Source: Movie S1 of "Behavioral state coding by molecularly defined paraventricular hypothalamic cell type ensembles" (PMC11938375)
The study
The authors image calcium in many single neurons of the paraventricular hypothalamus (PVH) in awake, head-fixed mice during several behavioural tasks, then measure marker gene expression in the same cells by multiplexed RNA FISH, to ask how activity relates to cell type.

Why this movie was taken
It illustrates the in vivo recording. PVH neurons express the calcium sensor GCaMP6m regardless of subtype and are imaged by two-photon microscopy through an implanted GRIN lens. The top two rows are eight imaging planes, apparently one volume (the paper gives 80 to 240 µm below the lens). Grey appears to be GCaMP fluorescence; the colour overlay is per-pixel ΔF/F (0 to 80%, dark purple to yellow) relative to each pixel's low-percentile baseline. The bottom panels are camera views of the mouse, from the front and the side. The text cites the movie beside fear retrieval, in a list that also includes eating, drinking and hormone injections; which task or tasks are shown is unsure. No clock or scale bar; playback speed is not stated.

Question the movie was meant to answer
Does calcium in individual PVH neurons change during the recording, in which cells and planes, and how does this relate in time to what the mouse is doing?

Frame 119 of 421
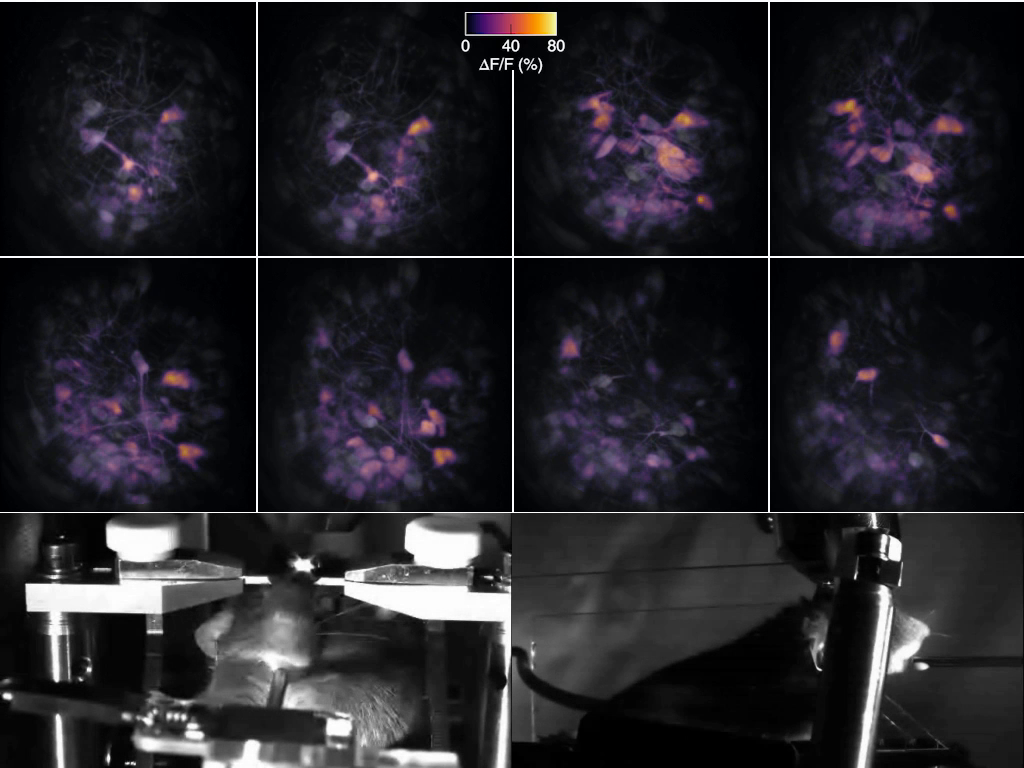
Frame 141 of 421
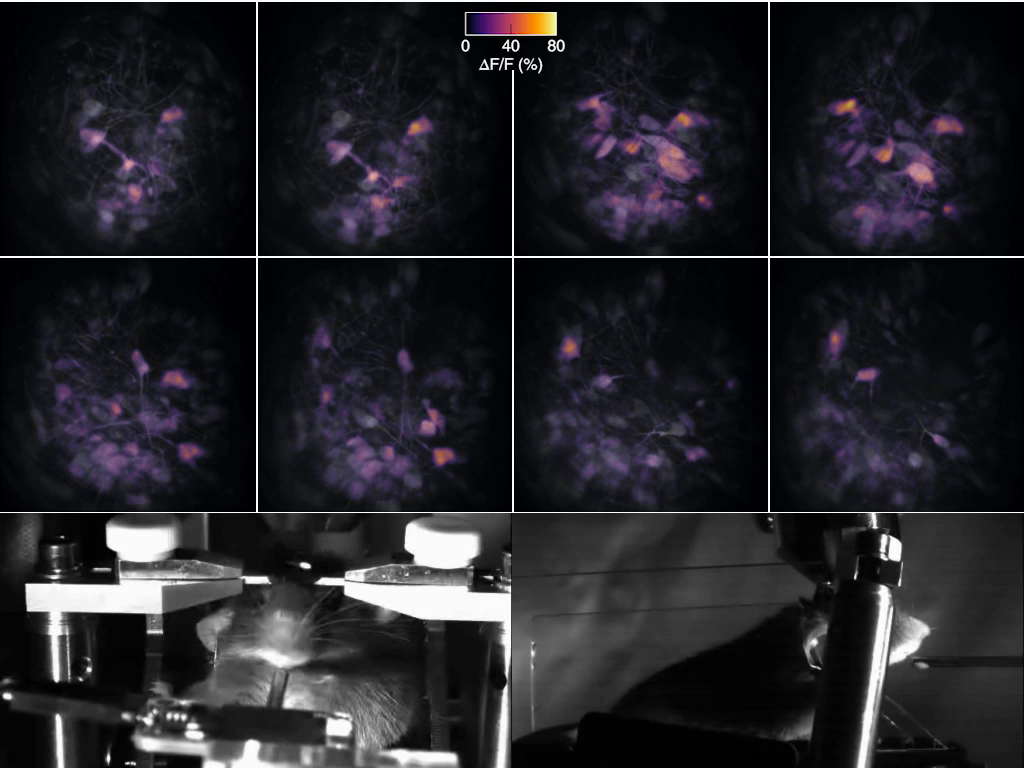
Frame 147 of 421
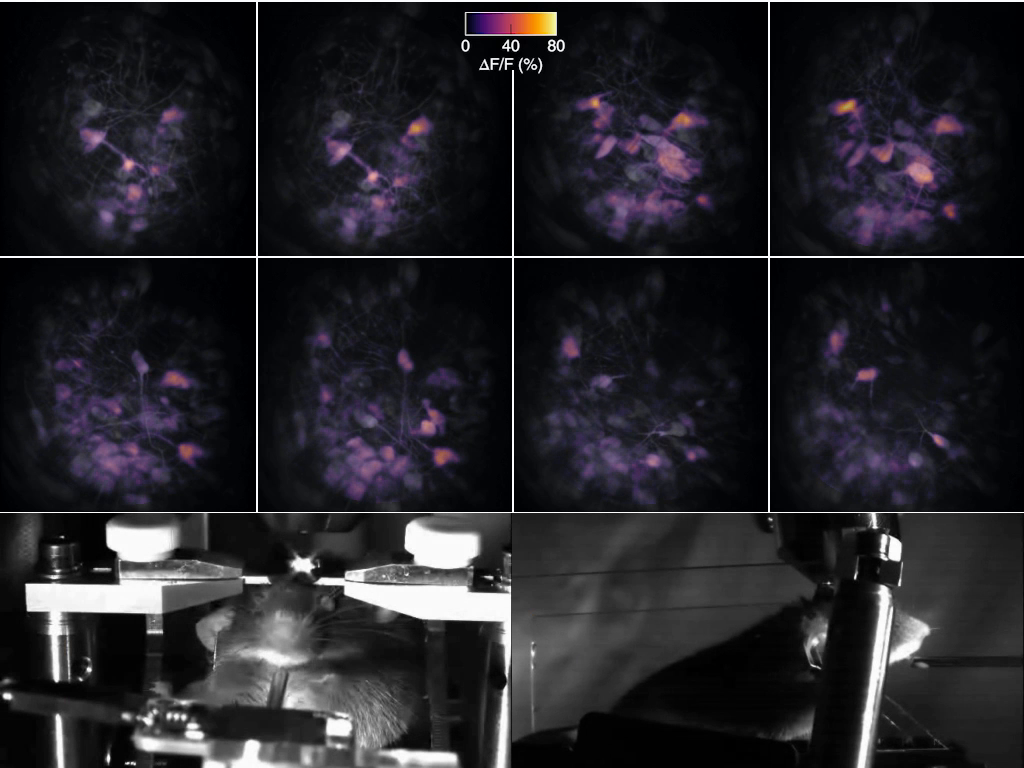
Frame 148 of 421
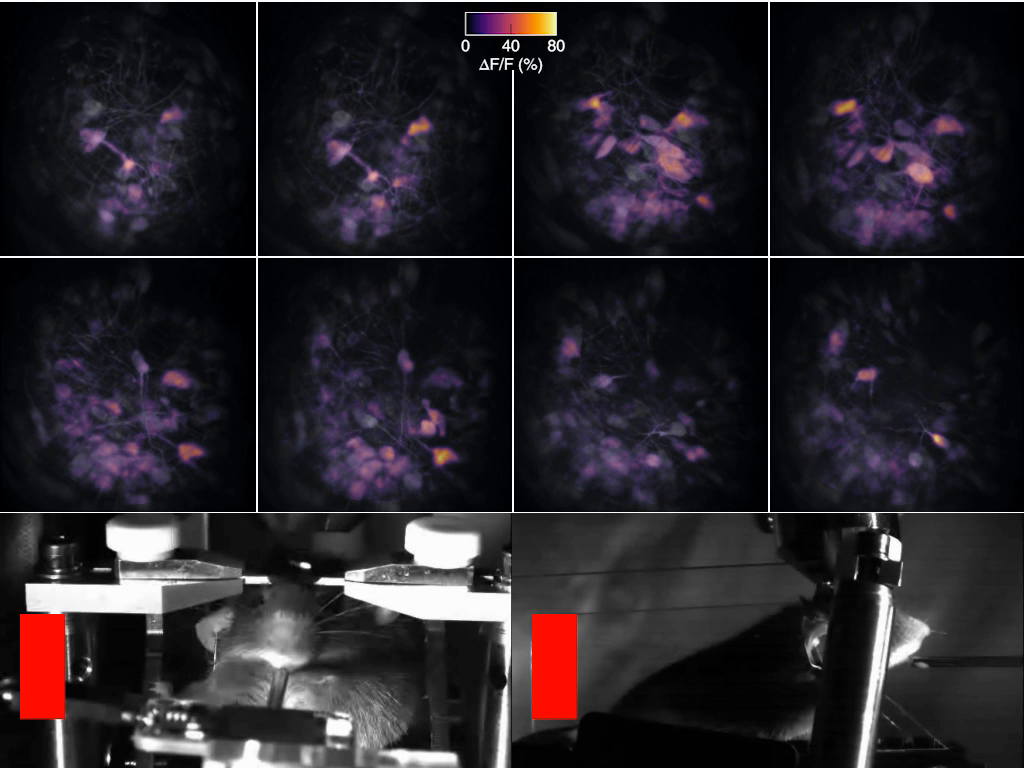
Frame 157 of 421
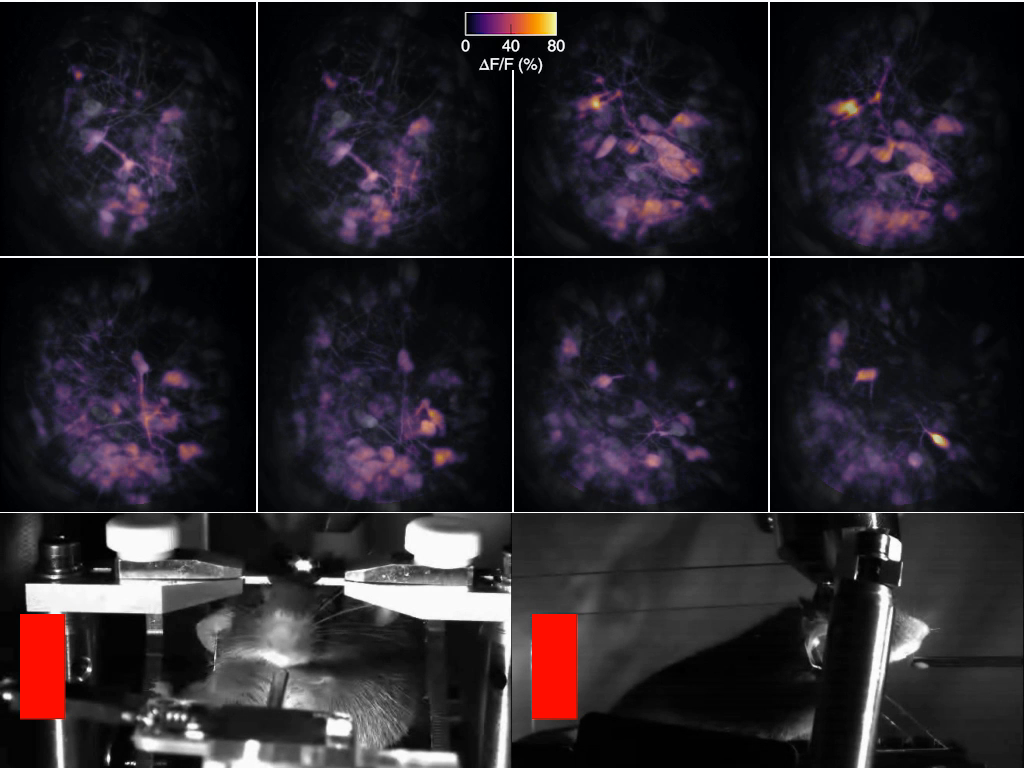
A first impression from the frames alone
One deep neuron flickers, latches on at marker onset and never switches off. Seen: the cell is silent during the first vigorous licking, is intermittently active from about 118, is already rising just before the marker, and reaches the top of the scale at 149, one frame after marker onset. It stays there to 421 while almost every other cell returns toward rest, and signal fills its process and seventh-plane match. The seventh-plane signal is below the ceiling and fluctuates about 25-50%, which argues against a frozen value. Established: a single GCaMP6m transient decays over about a second or more, so this needs continued calcium entry or failed clearance. Inference: a plateau potential, tonic firing holding a lasting state, or recruitment by a slow modulator. Calcium overload or photodamage is a serious alternative, and the pre-marker flickers weaken a pure cue trigger.

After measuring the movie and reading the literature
One fear-cue neuron stays bright until trial's end
In one trial, one deep hypothalamic neuron out of 87 tone-active cell-like spots jumped to a high calcium level when a shock-associated tone began and was still high, though fluctuating, when the recording ended nearly two minutes later.

What cannot be tested comes first: there is one trial and no second movie, the grey image is a static average, and the cell's genes are unknown. Re-triggering, resetting and cell health are open.

The movie is one fear-retrieval trial. A sated mouse eats Ensure from frames 75-76, a shock-conditioned tone (red box) plays during 148-195, the spout leaves at 273-274, and the trial ends at 421. The published 20 s tone implies about 2.4 frames per second.

The observation is real. A teardrop-shaped neuron in the deepest plane shows almost no displayed activity at rest or in early licking, becomes intermittently active at frame 118, and jumps as the tone starts. One detail was wrong: it is flat, not rising, just before the tone. The step is 7 standard deviations of its own pre-tone steps; 12 of 104 cell-like groups exceed 3.

Because the soma saturates the display, I measured its unsaturated rim and its seventh-plane match. Both climb for about 40 s after the step's tone period ends and then fluctuate at a high level to the last frame, about 113 s in all. Plane 7 dips after spout withdrawal and recovers within about ten seconds. Of 87 tone-active groups, only this one ends at half its tone level or more.

The best reading is a tone-recruited neuron with an unusually long after-response. The paper already describes slow recovery after the fear cue in Crh-rich neurons, one of nine staying near maximum until spout withdrawal. Sustained activity is also known in CRH neurons of this nucleus. What remains is one unidentified cell in one trial that lasts longer.

Several results go against a clean cue-triggered latch. The cell was active about 12 s before the tone. The plane-7 match has its largest jumps much later, not at the tone. Late fluctuations correlate moderately with residual population signal, so part may be shared imaging noise or motion. None of the nine trial-pooled MC5-Crh traces stays at maximum to trial end. Trial pooling could hide such a cell (inference).

Photodamage or calcium overload remains possible: the cell is unique, still climbing after the tone, and never seen to return. The step's timing and the dip and recovery argue against it. An axial shift is unlikely, since plane-8 neighbours return to rest.

Deciding test: this cell's raw fluorescence across all 5-6 trials, with its FISH profile.

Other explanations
1. Pathological calcium rise or photodamage in one cell (about 18%). For: unique in 87, ceiling brightness, continued climb, no return, 90-100 mW after the objective. Against: main step within the first two tone frames; levels fluctuate, partly fall and recover. Needs later trials.
2. Recruitment beginning during eating (frame 118) that happened to intensify at the tone (about 17%). For: sharp pre-cue onset; later, larger plane-7 jumps unrelated to the tone. Against: flat for the six frames before the tone; step is 7 s.d.. One trial cannot exclude chance.
3. Axial shift bringing the cell into focus (about 3%). Against: processes and plane 7 brighten too, and neighbouring plane-8 cells rise and fall normally. In-plane drift cannot be tested, because the grey image is a static template. Late plane-7 fluctuations correlate 0.43-0.49 with residual population signal, so some modulation may be motion or shared imaging noise.
4. Display effect as the main cause of the apparent permanence (about 7%). The 80% ceiling hides soma modulation, the -50 offset clips small early signals, and a dim baseline inflates dF/F. Against: the unsaturated rim and plane 7 also stay high.

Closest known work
Nearest: PMC11938375 (source, opened). Same preparation and task; slow decay after the fear cue in MC5-Crh, one of nine traces near maximum 33 s after the tone. What is left as new: one unidentified cell, in one trial, still high at least 95 s after tone offset.
PMC10739955 (opened, passages): PVN CRH neurons, photometry and single-cell miniscope; the activity increase lasts as long as exposure to a neutral context. Same: sustained PVN activity. Differs: the context is continuously present; CRH cells only.
PMC9278954 (opened, passages): CRH PVN units shift from rhythmic bursts to sustained single spiking with noxious nerve stimulation; a possible spiking mechanism. Differs: anaesthetised, no learned cue.
PMC13250170 (opened, passages): PVN CRH calcium continues to rise after the end of prefrontal terminal stimulation. Differs: optogenetic drive.
PMC11499281, PMC11499253 (abstracts in search only, not opened): line-attractor dynamics in the hypothalamus during aggression and mating; different nucleus and state.

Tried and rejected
- Hue decoding of plane-7 dF/F: incoherent (about 70% before the tone, 7% during) because a grey template is blended in.
- Phase-correlation drift test: near zero, but the grey layer is a static template, so uninformative. A resting-fluorescence check fails for the same reason.
- Plane 7 as independent evidence: rejected; it is probably the same cell sampled axially, or its out-of-focus light.
- First count used 189 local maxima (159 of 162 tone-active below half; the 3 exceptions are this cell); replaced by 87 merged tone-active groups.
- Spectrum of late plane-7 fluctuations: no dominant period.
- Matching the cell to a published ROI: not achieved.

